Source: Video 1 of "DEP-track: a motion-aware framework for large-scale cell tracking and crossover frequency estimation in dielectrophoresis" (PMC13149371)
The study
The authors develop software that detects and follows many single cells moved by dielectrophoresis (DEP, motion of polarizable particles in a non-uniform electric field), to estimate the frequency at which each cell's DEP motion reverses direction.

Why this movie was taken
It appears to show tracking output on a full-length recording. Cells are probably human breast cancer MCF-7, in low-conductivity sucrose buffer on a chip with a circular-hole electrode array; the ID numbers suggest the least dense of three datasets, but this is unsure. Single bright-field panel, circular field of view, no fluorescence. Coloured circles and ID numbers are software overlays marking tracked cells; colours are taken to distinguish identities, not report a biological signal. The AC field (2 Vp-p) is swept between 1 and 41 kHz, stepped through fixed frequencies, then swept again. Acquisition was 10 frames per second for 13,200 frames (1,320 s); the printed number is the acquisition frame, and the movie is subsampled (about 27 frames, 2.7 s, per step). No scale bar; field about 1.5 mm².

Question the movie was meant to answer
How do the cells move while the field frequency changes, and does each label stay with its cell?

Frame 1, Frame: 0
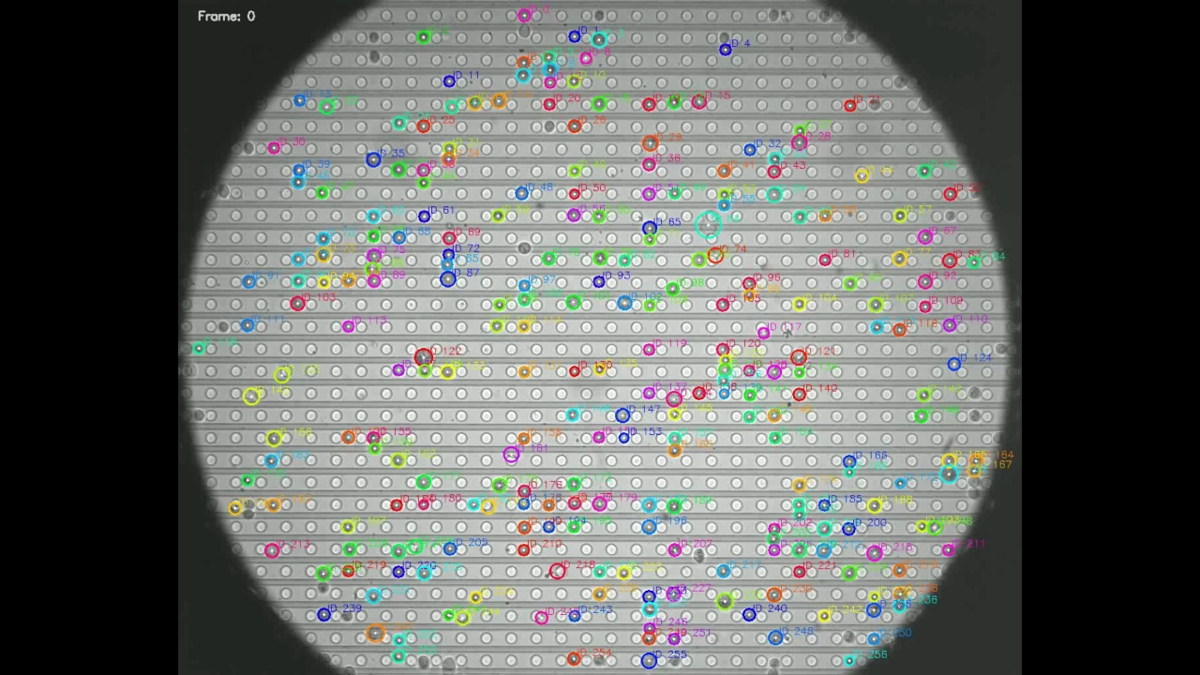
Rounded, suspended cells, probably MCF-7, act here as passive electrical particles: a nearly insulating membrane around conductive cytoplasm. At low frequency the membrane shields the interior, so in ion-poor sucrose buffer the cell polarizes less than the medium and is pushed toward weak field (negative DEP). As frequency rises, the membrane's capacitance increasingly passes current, the cytoplasm is exposed to the field, and the cell is drawn to strong-field electrode edges (positive DEP). The crossover depends on cell radius, membrane capacitance (raised by folds and microvilli), membrane conductance and buffer conductivity, so single-cell crossovers can reveal membrane differences. The 1–41 kHz sweep should make intact cells shuttle between these positions.

At the start, labels numbered up to about 256 mark scattered cells, mostly single, with bright centres where their round bodies refract light. Many sit midway between neighbouring holes along an electrode row; others lie between rows. The inter-hole positions are probably field minima, which would fit negative DEP, but one frame cannot separate active holding from settling or earlier handling. Apparent size varies, and the large ID 122 could be one big cell or a cluster. Some unlabelled dark bodies may be out-of-focus or non-viable cells; their viability is unknown.

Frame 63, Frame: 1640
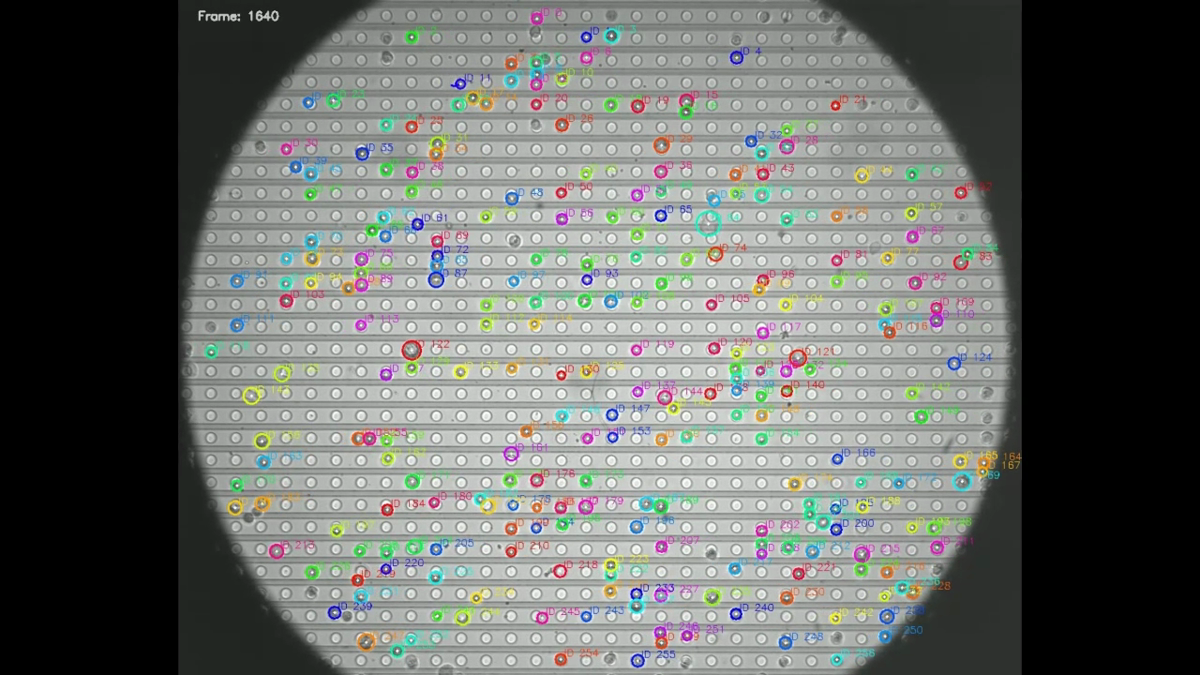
Most cells now appear to have crossed from negative to positive DEP. They sit almost motionless between holes for the first 80 s, then from about Frame 787 to 867 draw in more tightly to the midpoints and the row centre, as if the field had just been switched on or strengthened. They then hold until about Frame 1430 and cross over the next 18 s or so, about 85% of labelled cells shifting half a hole spacing (roughly 20 µm) onto the holes. Neighbouring cells move in opposite directions (ID 25 toward one hole, ID 30 toward the other), which rules out bulk flow or stage drift. Starting between holes therefore does look like holding at weak field. The crossing is gradual and spread over many seconds, so the frequency probably rose steadily through the crossovers of different cells, though the frames give no frequency readout.

The response varies: ID 11 carries a fresh track tail, ID 61 is only partway, and ID 124 does not move. ID 161 and ID 218 also stay put, but their rings enclose no clear cell body and probably mark debris or surface features. One unlabelled dark cell had shifted by Frame 1080, suggesting a different crossover. The stacked cells ID 69–87 move together, possibly touching or coupled by their induced dipoles. Most labels I can follow stay with their cells.

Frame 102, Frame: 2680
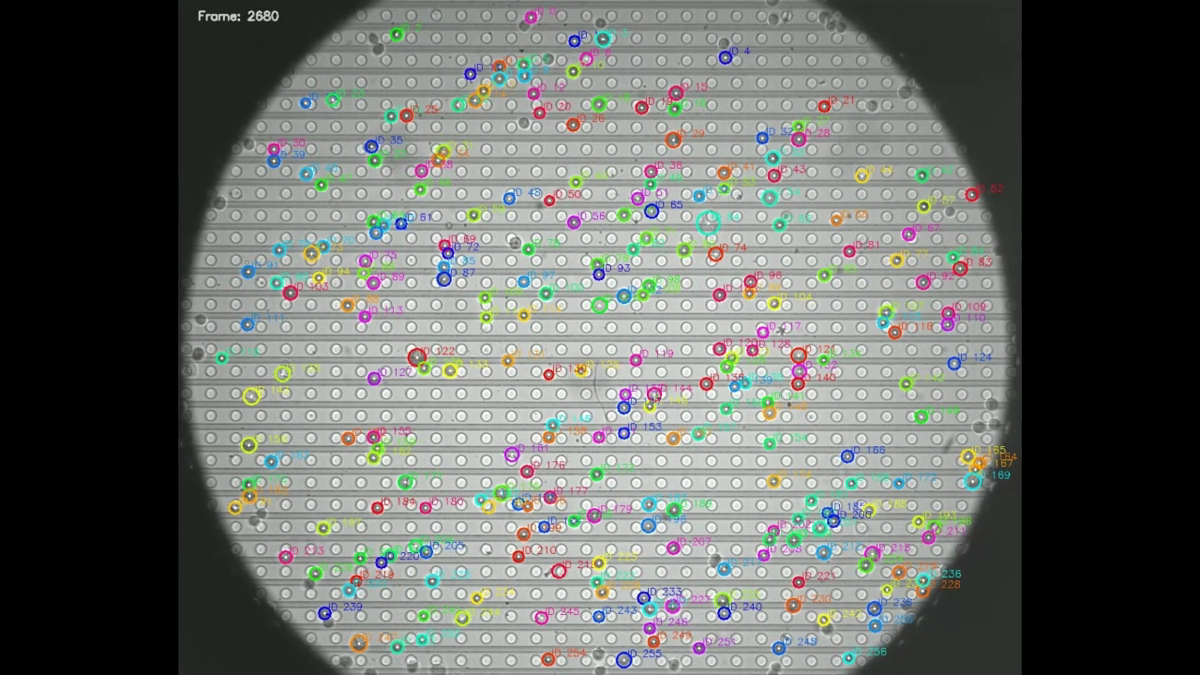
Most cells have now been pushed off the holes again, so positive DEP has probably given way to negative DEP. They stay on the holes until about Frame 2494, then within the next 19 s most move roughly half a spacing into the gaps. ID 4 and ID 26 leave in opposite directions, and simply removing the field should not drive such shifts, so active repulsion fits better. The frequency probably fell below most crossovers, perhaps as the sweep restarted. The membranes again shield the cytoplasm, and this reversibility suggests they remain largely intact.

ID 61 was late rather than unresponsive: it reaches its hole by Frame 1800. It and ID 39 then exit on the far side, so cells need not return to their original gaps. The ID 69–87 stack and large ID 122 are displaced less, possibly through contact or slower, ongoing motion. ID 161, ID 124 and ID 218 again barely move, strengthening the case that they are stuck or electrically unresponsive. Labels I can follow stay with their cells.

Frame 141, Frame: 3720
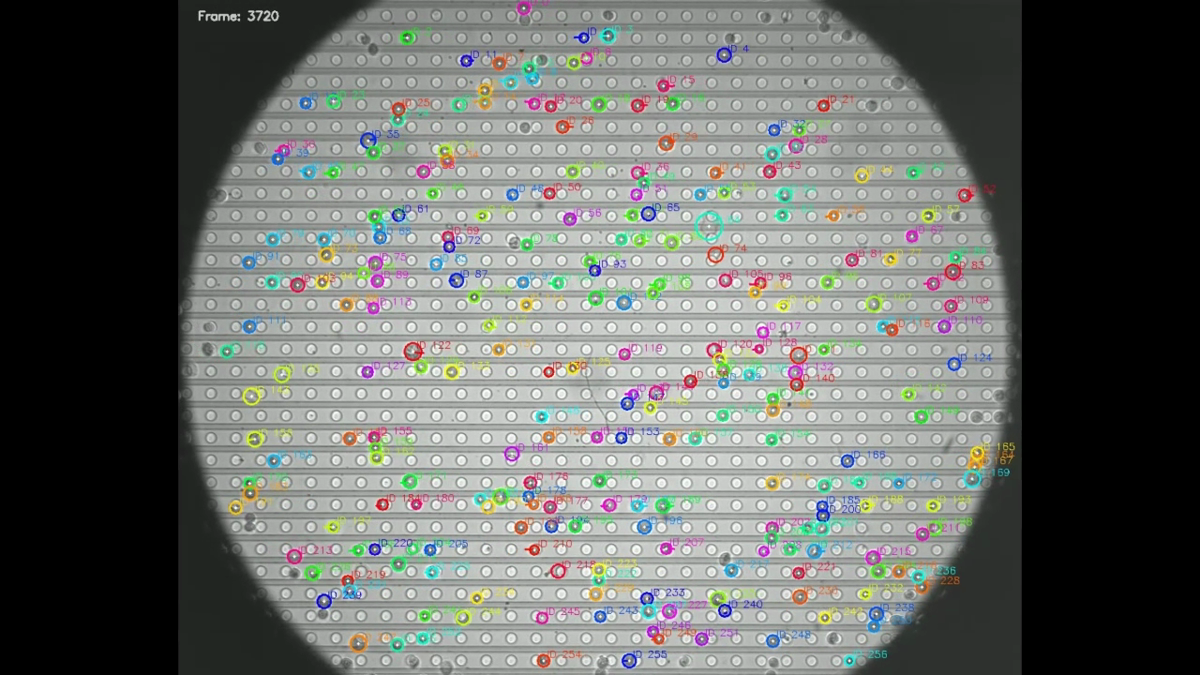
Many cells are starting a second crossing to positive DEP, after a pause and a sharp recapture in the gaps. Leaving the holes took until about Frame 2813, ID 127 and large ID 122 among the cells finishing late, so ID 122 was slow rather than blocked. All motion then stops together for about 59 s, with cells only loosely midway and many lying between rows. Drift stopping for every cell at once suggests that the field was off, or the force close to zero. From about Frame 3400 cells pull back within seconds to the midpoints and row centres, so weak field is again a stable position under an active force.

The crossing itself begins only in the last 2.7 s: ID 12 and ID 20 move one way and ID 26 the other, each toward a nearby hole, and about a quarter of labels are already there. So abrupt a start suggests that the frequency jumped rather than climbed, letting current through the membrane capacitance.

ID 50 and ID 130 have not yet started, which could mean higher crossovers or weaker local field. The ID 69–87 stack loosens: ID 85 slips sideways, then returns past midway toward one hole during the recapture, while ID 87 starts toward the opposite hole, so they were not firmly adhered. ID 25 and its neighbour turn from side by side to stacked across the row during the recapture, probably because interacting dipoles realign once the field acts again. ID 161, ID 124 and ID 218 again stay put.

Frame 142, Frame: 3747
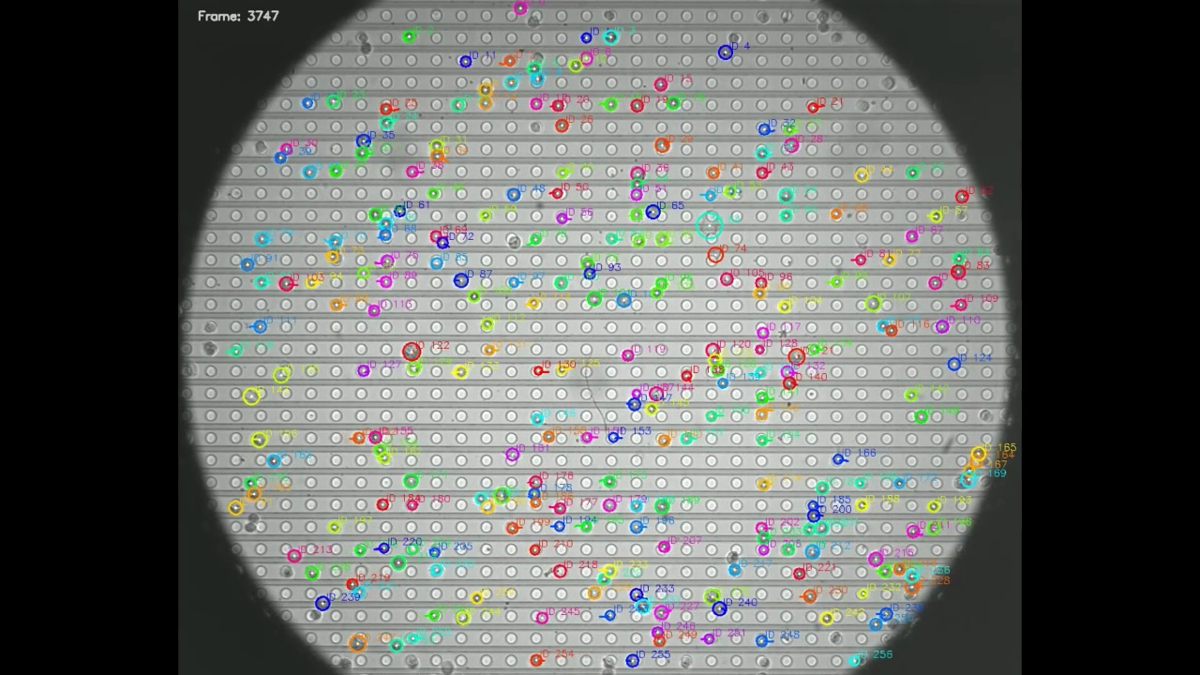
Most tracked cells now complete their second crossing to positive DEP, many covering the half spacing (roughly 20 µm) in 2.7 s, as strong field at the holes outpulls viscous drag. ID 75 and ID 89 move one way and ID 25 the other, all ending at holes. ID 50 and ID 130, the earlier laggards, now reach or nearly reach theirs, so they were only seconds late.

ID 61 still sits between holes, as do its row neighbour and ID 113. ID 61 also lagged in the first crossing, which hints at a higher crossover frequency of its own, although neighbours crowding the nearest hole could also hold it back. The stacked pairs slide as units but loosen: ID 69 reaches its hole while ID 72 stops partway, and ID 25 separates slightly from ID 24.

The unlabelled dark cell beside ID 26 also moves onto a hole, so it responds to the field and a dark look alone does not show lost membrane integrity. ID 161, ID 124 and ID 218 barely move.

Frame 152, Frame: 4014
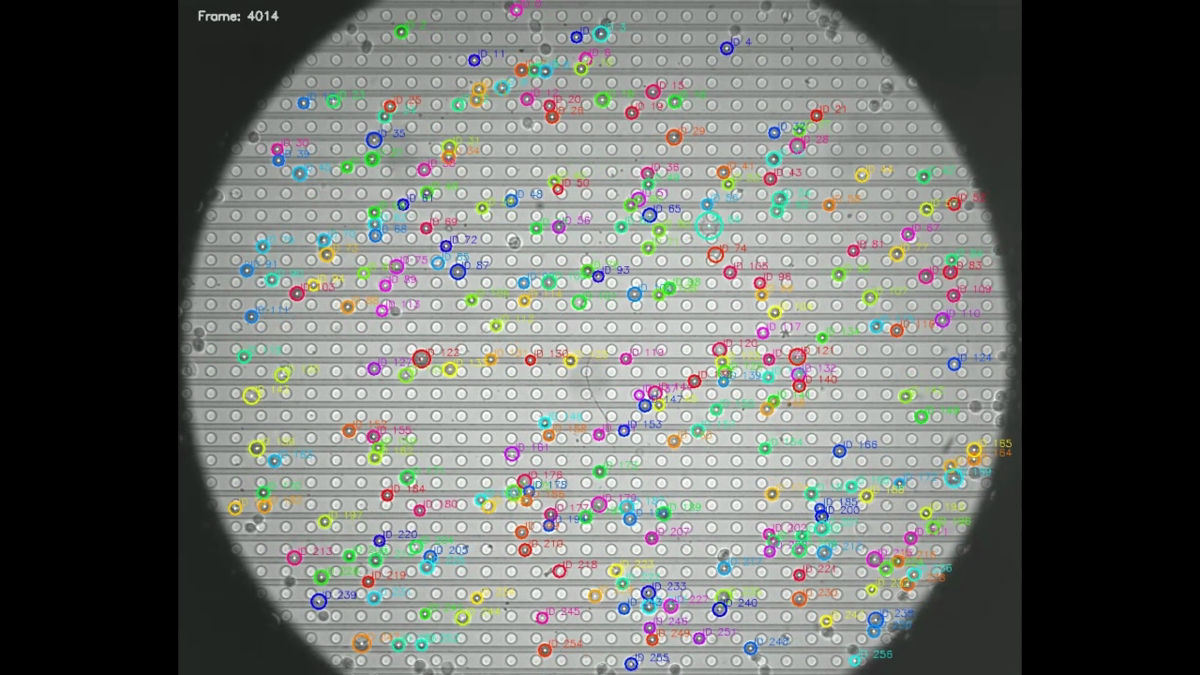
Most cells now return to negative DEP after a brief stay on the holes. They hold until about Frame 3880, then drift off over the next 13 s, ID 127 and ID 130 leaving in opposite directions along one row. The start is abrupt and the motion then slows, so the frequency has probably stepped back below most crossovers rather than drifted there. ID 103 and ID 122 creep outward far more slowly than cells snapped in, as expected if repulsion is weak near crossover or fades away from the hole.

The cells that lagged on the way in were slow, not unresponsive: ID 72 joins ID 69 at the hole by Frame 3800, and ID 61 gets there by about Frame 3880, just before release. ID 61 is late for a second time, which supports a higher crossover or a weaker local field. ID 69 and ID 72 then part in opposite directions, so they were not adhered.

ID 113's cell changes as it enters its hole: between about Frames 3774 and 3800 it turns from a bright-centred body into an evenly grey one. ID 256's cell does the same about 2.7 s earlier. Both labels stay behind on the hole while the grey bodies later move away, so tracking is lost. Losing the bright, refracting centre could mean the membrane has become leaky under the field, though a focus change is possible. ID 161, ID 124 and ID 218 remain fixed.

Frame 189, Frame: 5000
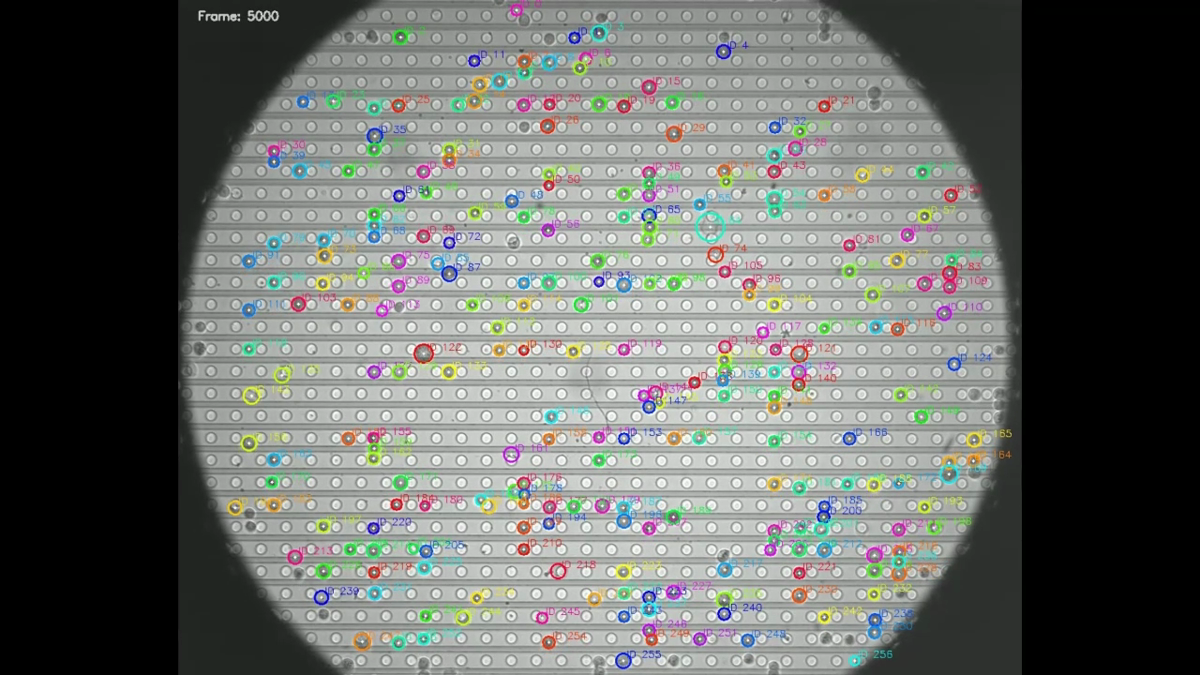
Most cells are recaptured tightly at midway sites; no crossing onto the holes occurs in this stretch. They finish drifting off the holes by about Frame 4147, then lie almost still for roughly 59 s, loosely placed and nearly half of them off the row centres. Between about Frames 4733 and 4890 they pull in together: the share of labels close to the midpoint rises from about 40% to 70%, and most off-row cells return to their row centres. ID 130 and ID 119, for example, slide back across to the row centre.

Motion that stops and restarts for all cells at once suggests the field was off, or the force near zero, and then returned. The same pattern came before the previous crossing, so midway sites probably are weak-field traps under negative DEP, with the membranes again shielding the cytoplasm.

Cells near the gaps need only a short move, while others have farther to go: ID 166 crosses most of its remaining distance within 5 s, ID 120 takes longer, and ID 89, stranded near a hole, reaches midway only by Frame 5000. That spread probably reflects distance and local field more than membrane differences.

The loosely staggered cells around ID 36, ID 51 and ID 65 line up straight across rows as the trap returns, probably by field trapping and dipole attraction. ID 161, ID 124 and ID 218 remain fixed.

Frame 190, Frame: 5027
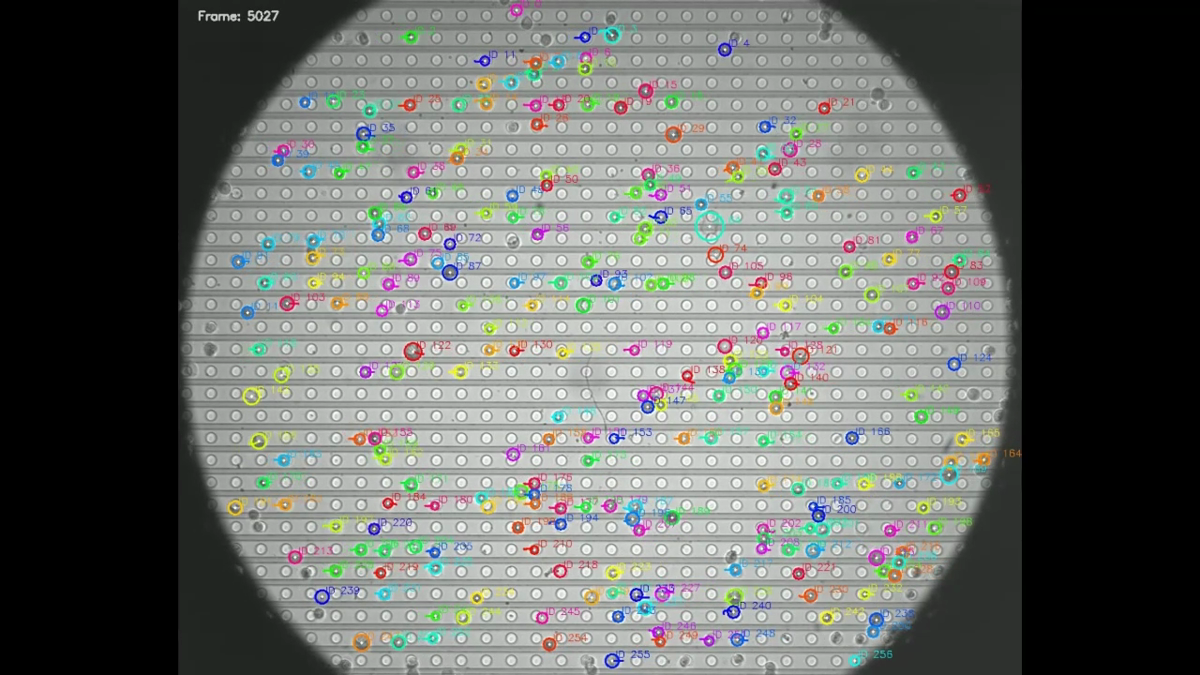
Many cells abruptly reverse their DEP response in a third crossing, leaving sites midway between holes for the holes themselves and covering up to half a spacing (roughly 20 µm) within 2.7 s. More than half of the labels are now at holes, against about 7% just before. ID 75 and ID 89 leave in opposite directions, as do ID 35 and ID 25, so local field gradients, not flow, drive them. This synchrony suggests the frequency jumped past many crossovers at once, so that current suddenly passes through the membrane capacitance and the cells polarize more than the buffer.

ID 61 gets only partway, lagging again, while ID 69, ID 72, ID 85 and ID 87 hardly move; crowding, weak local force or different crossovers could explain this. The column around ID 51 and ID 65 breaks apart sideways, so its alignment was reversible rather than firm adhesion. ID 161, ID 124 and ID 218 remain essentially fixed.

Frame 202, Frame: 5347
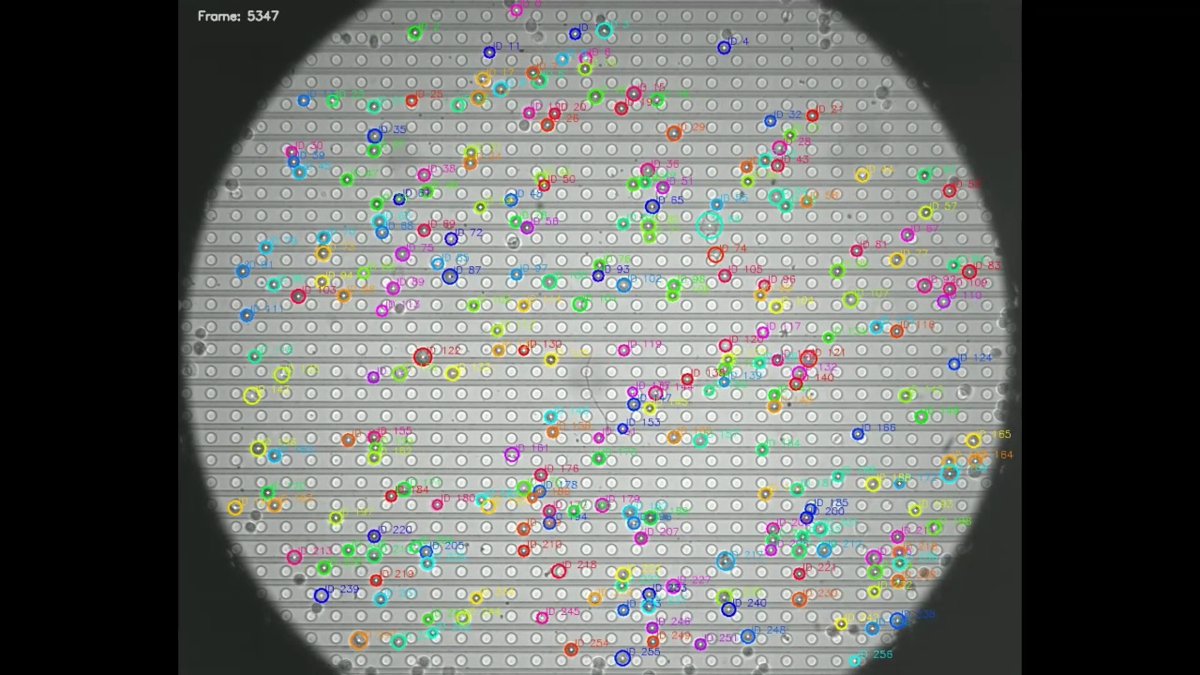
Most cells again reverse their DEP response and leave the hole columns, but more slowly than they arrived. They finish arriving by Frame 5080 and hold until about Frame 5187. Over the next 16 s, they drift to sites midway between holes, some also moving between rows. ID 130 and ID 119 leave in opposite directions along the same row, so flow is not the cause. The release starts at once in many cells and then slows, so a frequency step that leaves only a weak repulsion, fading as cells get away from the holes, fits better than a gradual passage through the crossovers. That cells scatter across rows instead of centring, as they did before the snap, also points to a weaker force.

While held, ID 132 and ID 140 lie stacked on one hole column, then shift sideways and tilt on release, so field trapping and induced-dipole attraction explain the stack better than firm adhesion.

ID 72 and ID 87 were late rather than unresponsive: both reach the column before drifting back. ID 161, ID 124 and ID 218 stay fixed. ID 217's ring enlarges over its cell and a dark neighbour, probably merging two cells in the tracking.

